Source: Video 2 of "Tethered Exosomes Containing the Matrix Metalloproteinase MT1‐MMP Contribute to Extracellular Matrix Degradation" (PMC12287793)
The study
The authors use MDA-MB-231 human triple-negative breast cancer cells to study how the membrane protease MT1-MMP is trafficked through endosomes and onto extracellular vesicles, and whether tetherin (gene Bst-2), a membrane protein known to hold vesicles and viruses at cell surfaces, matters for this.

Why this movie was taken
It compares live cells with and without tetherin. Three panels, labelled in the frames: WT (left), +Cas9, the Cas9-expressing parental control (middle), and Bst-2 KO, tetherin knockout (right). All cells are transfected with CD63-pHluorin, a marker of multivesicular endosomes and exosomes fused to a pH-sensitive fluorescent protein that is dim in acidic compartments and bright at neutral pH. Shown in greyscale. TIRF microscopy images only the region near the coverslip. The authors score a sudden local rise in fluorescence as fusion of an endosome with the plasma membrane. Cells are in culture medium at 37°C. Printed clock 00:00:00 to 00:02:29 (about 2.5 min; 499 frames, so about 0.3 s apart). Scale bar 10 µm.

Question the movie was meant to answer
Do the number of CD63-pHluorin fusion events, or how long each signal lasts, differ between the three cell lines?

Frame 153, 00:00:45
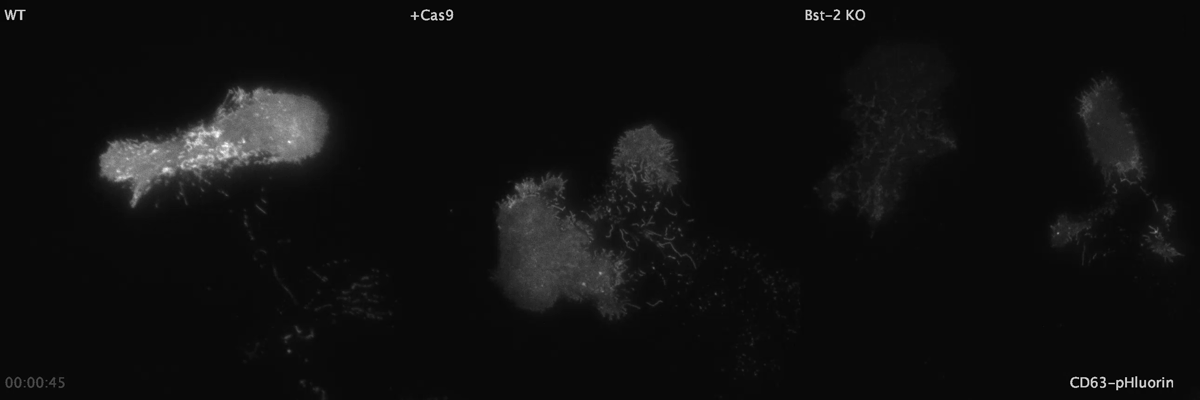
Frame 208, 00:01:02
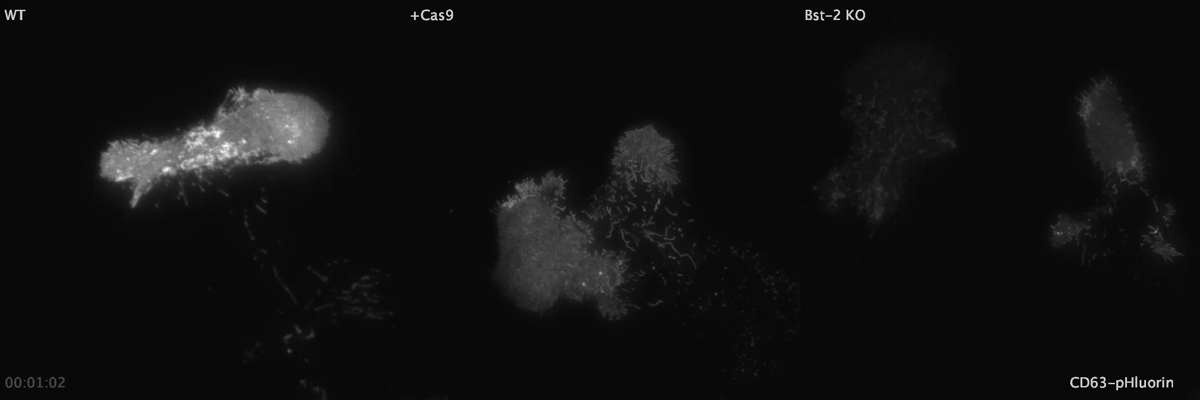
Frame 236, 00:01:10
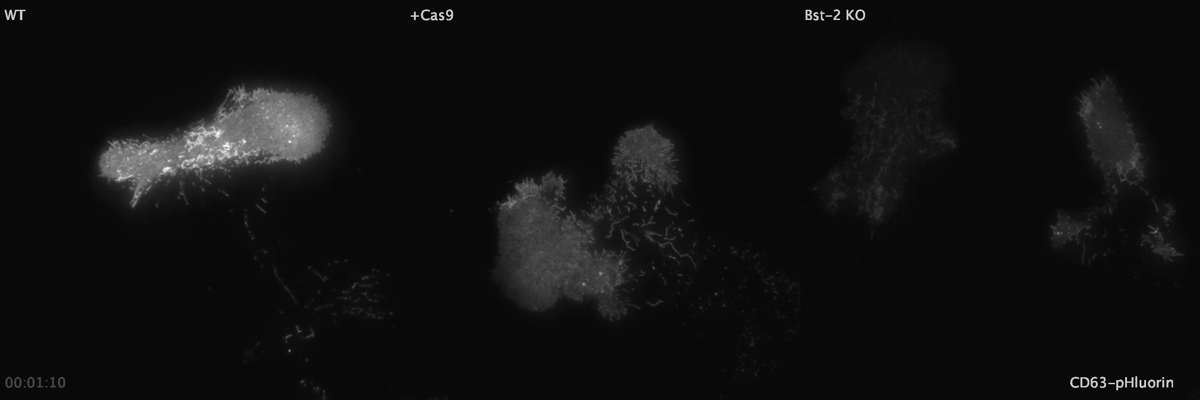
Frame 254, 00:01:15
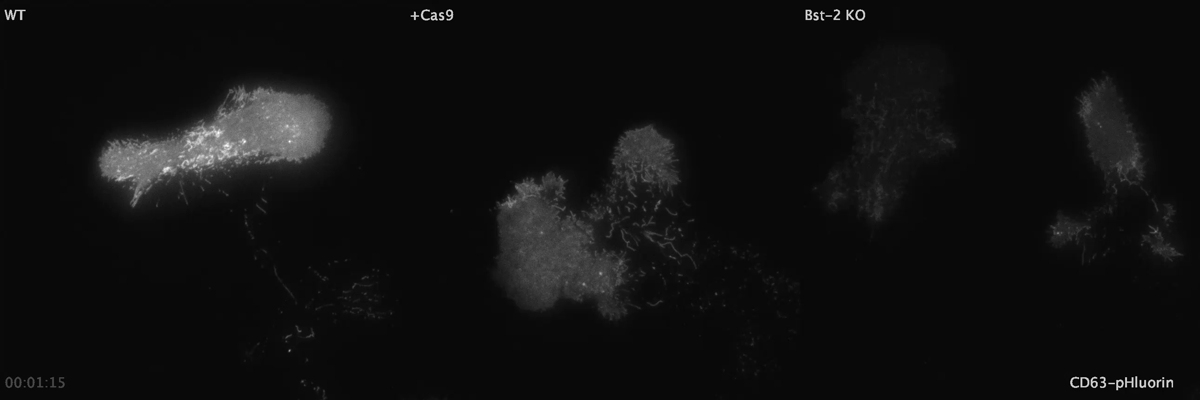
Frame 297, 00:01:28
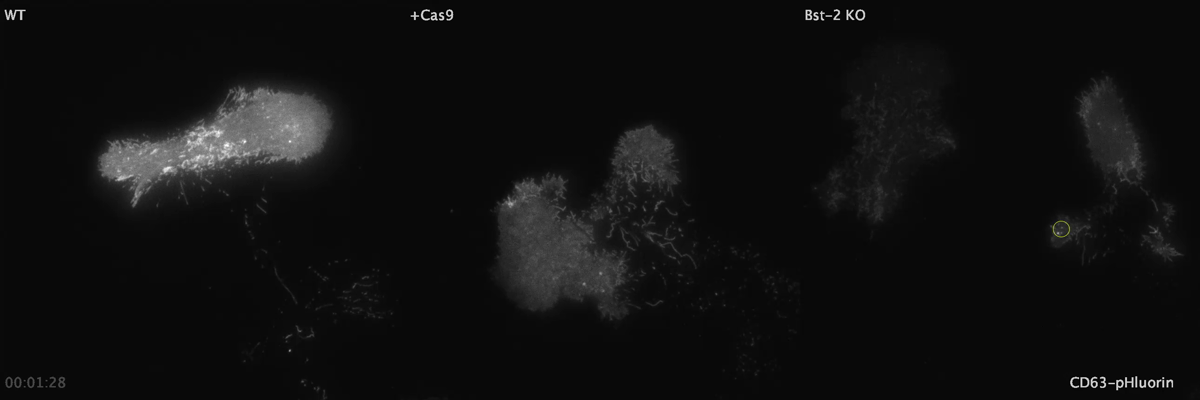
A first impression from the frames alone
One knockout site brightens abruptly again and again. Seen, from the notes: the same compact punctum jumps or brightens at about 0:40, 0:58, 1:20, 1:39 and 2:08, with separate fusions within a micron or two. The contact sheet shows a strong signal there around frame 271. Inference: either a preferred fusion site receives successive endosomes, or one partly open endosome repeatedly opens and reacidifies (kiss-and-run), or a later endosome fuses onto the first. Repeated opening would also make counts of jumps overestimate the number of endosomes secreted, directly affecting the study's question. The later rises are smaller, so axial movement remains possible for those.

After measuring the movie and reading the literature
Endosomes repeatedly flash beside one spot
In one lobe of a tetherin-lacking breast cancer culture, six clear sudden endosome-opening flashes occurred within about half a micron of one long-lived bright dot in 2.5 minutes, from at least two positions beside the dot, which suggests, but does not prove, a favoured release site.

Whether each flash is a new endosome or a reopened one needs a pH-insensitive second tag, which this movie lacks. What follows concerns one site in one lobe.

The first reader saw one bright dot in the small knockout lobe brighten again and again. It does: all five reported jumps are there, with a sixth at 398 and a weak one at 29; a neighbour appears at 160 and the circled event at 264. Steps take one or two frames and decay over about one to several seconds.

The new light is mostly not centred on the dot. The dot is stationary to about 0.06 px; additions lie 0.13-0.16 µm (136, 269, 430), 0.44-0.49 µm (196, 332, 398) and 0.70 µm (160) away. Frames 197, 332 and 398 visibly show a second spot. Thus "the same punctum" is partly blur. Allowing about 0.1 µm uncertainty, the six jumps need at least two endosomes, not necessarily six.

In four of nine events (136, 160, 197, 398) the surrounding ring brightens while the centre fades, suggesting CD63 spreading into the surface membrane. In the other five this was unmeasurable or marginal, the core clearly widened only at 398, and slow background drift may contribute.

Within the lobe body, 13 pairs lie within 0.5 µm against 2.2 expected (p<0.001), 6 against 1.1 at a stricter threshold (p=0.002), but 2 against 0.84 for the largest seven (p=0.18). Event density is 0.31 per µm2 against 0.039 in the upper knockout cell, which has no close pairs, and about 0.02-0.03 by hand in Fig. 4F. A cluster above three events occurred in one of five CD63 regions. WT has two close pairs (p=0.01); Cas9 and Video 1's CD63 cell show none beyond chance at 0.5 µm. Thresholds were not matched, so nothing here speaks for an effect of tetherin loss.

My reading is a local concentration of successive fusions (separate endosomes for most jumps about 0.6; a genuinely preferred site about 0.4; both inferred). Reopening could explain repeats within a subsite, and compound fusion the jumps nearest the dot. The over-counting worry is weakened, not removed.

In the passages and figures examined (Figs 1, 4, S3), the paper gives only event density and duration; its yellow circle encloses three events without comment. Verweij 2018 saw no preferential sites with this reporter; adhesion-linked bursts and preferred virus exit sites are known. New is the rapid succession at one sub-micron site.

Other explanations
1) One endosome reopening and reacidifying. For: f136 and f269 are 0.07 µm apart, f196 and f332 0.08, f398 0.14-0.20 from those, so each subsite could be one endosome; no pH-insensitive tag. Against: two subsites 0.3-0.6 µm apart; unequal steps (15 to 91); spreading ring in 4 events; L does not dim below its earlier baseline before a jump. One endosome for all 6: 0.08; reopening for some same-subsite pairs: 0.3.
2) Compound fusion of later endosomes onto a persistently open one (L). For: f136, f269 and f430 lie only 0.13-0.16 µm from L; residual light stays after 136, 160 and 269; MDA-MB-231 endosomes stay fused >10 min after ionomycin (PMC6080937). Against: f160, f197, f332 and f398 start as separate spots. 0.25 for near-L jumps.
3) Axial or focus movement. Against: added light off-centre, one-to-two-frame rise, spreading, no simultaneous step in neighbours. For: f430 (width 0.67-0.79 px, ring about 2 SD) and f29 remain open. 0.05 overall, 0.35 for f430.
4) A small lobe packed with endosomes. For: about 8-fold event density over the upper KO cell; endosome positions unseen. Against: the null was already confined to the lobe body. 0.35.
5) Compression, annotation or frame artefact: <0.03.
6) Tetherin loss: not testable from one lobe. Upper KO cell shows no close pair and WT shows 2 (p=0.01). 0.05.

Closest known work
Nearest opened: PMC5839777 (passages), Verweij 2018: same reporter and TIRF, other cells; "did not observe preferential sites for MVB-PM fusion". Same assay; this one site differs from that statement.
PMC6080937 (passages): CD63-pHluorin in MDA-MB-231 after ionomycin; endosomes stay fused >10 min. Same cell line, stimulated; no repeated steps at one site in the passages read.
PMC4435734 (passages), Sung 2015: CD63-pHluorin bursts precede adhesion formation; site-linked secretion, but frames 30 s apart.
PMC10883806 (passages): individual herpes virus particles exit by exocytosis at preferential, cell-type-dependent sites. Same principle, other cargo.
PMC11605659 (passages): CD63 compartments and insulin granules localise apart; no repeat-fusion analysis found.
PMC7190671 (keywords): no matching passage.
PMC11795275 (search opening only): compound and sequential exocytosis in beta cells. Hoshino 2013: not opened.
Left as new: second-scale succession of CD63 jumps at sub-0.5 µm subsites in an unstimulated cell, at one site. Six-plus searches are not exhaustive.

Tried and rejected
Single reopening endosome for all jumps (rejected by subsite separation; not rejected within a subsite). Whole-lobe or focus jumps (only slow drift). Duplicate frames (none). Clustering as a general property: Cas9 (28 events, 2 pairs <0.5 µm against 1.0, p=0.27) and upper KO (9 events, 0 pairs) show none; WT right lobe (9 events) 2 pairs against 0.19, p=0.01. The comparison is not sensitivity-matched: thresholds were 8 in Cas9 and 12 in WT, and at threshold 12 the KO lobe itself is not significant (p=0.18) while WT is. A tetherin effect therefore has no support. The dim left KO cell was not tested. Clock-text detections and circle-switch detections at f359-368 were excluded. The detector recovers circled events in WT (f160) and KO (f265, plus f270); the Cas9 circled event was partly masked. Lobe events away from L (f45, f156, f217, f392) were counted by the detector but not individually examined.

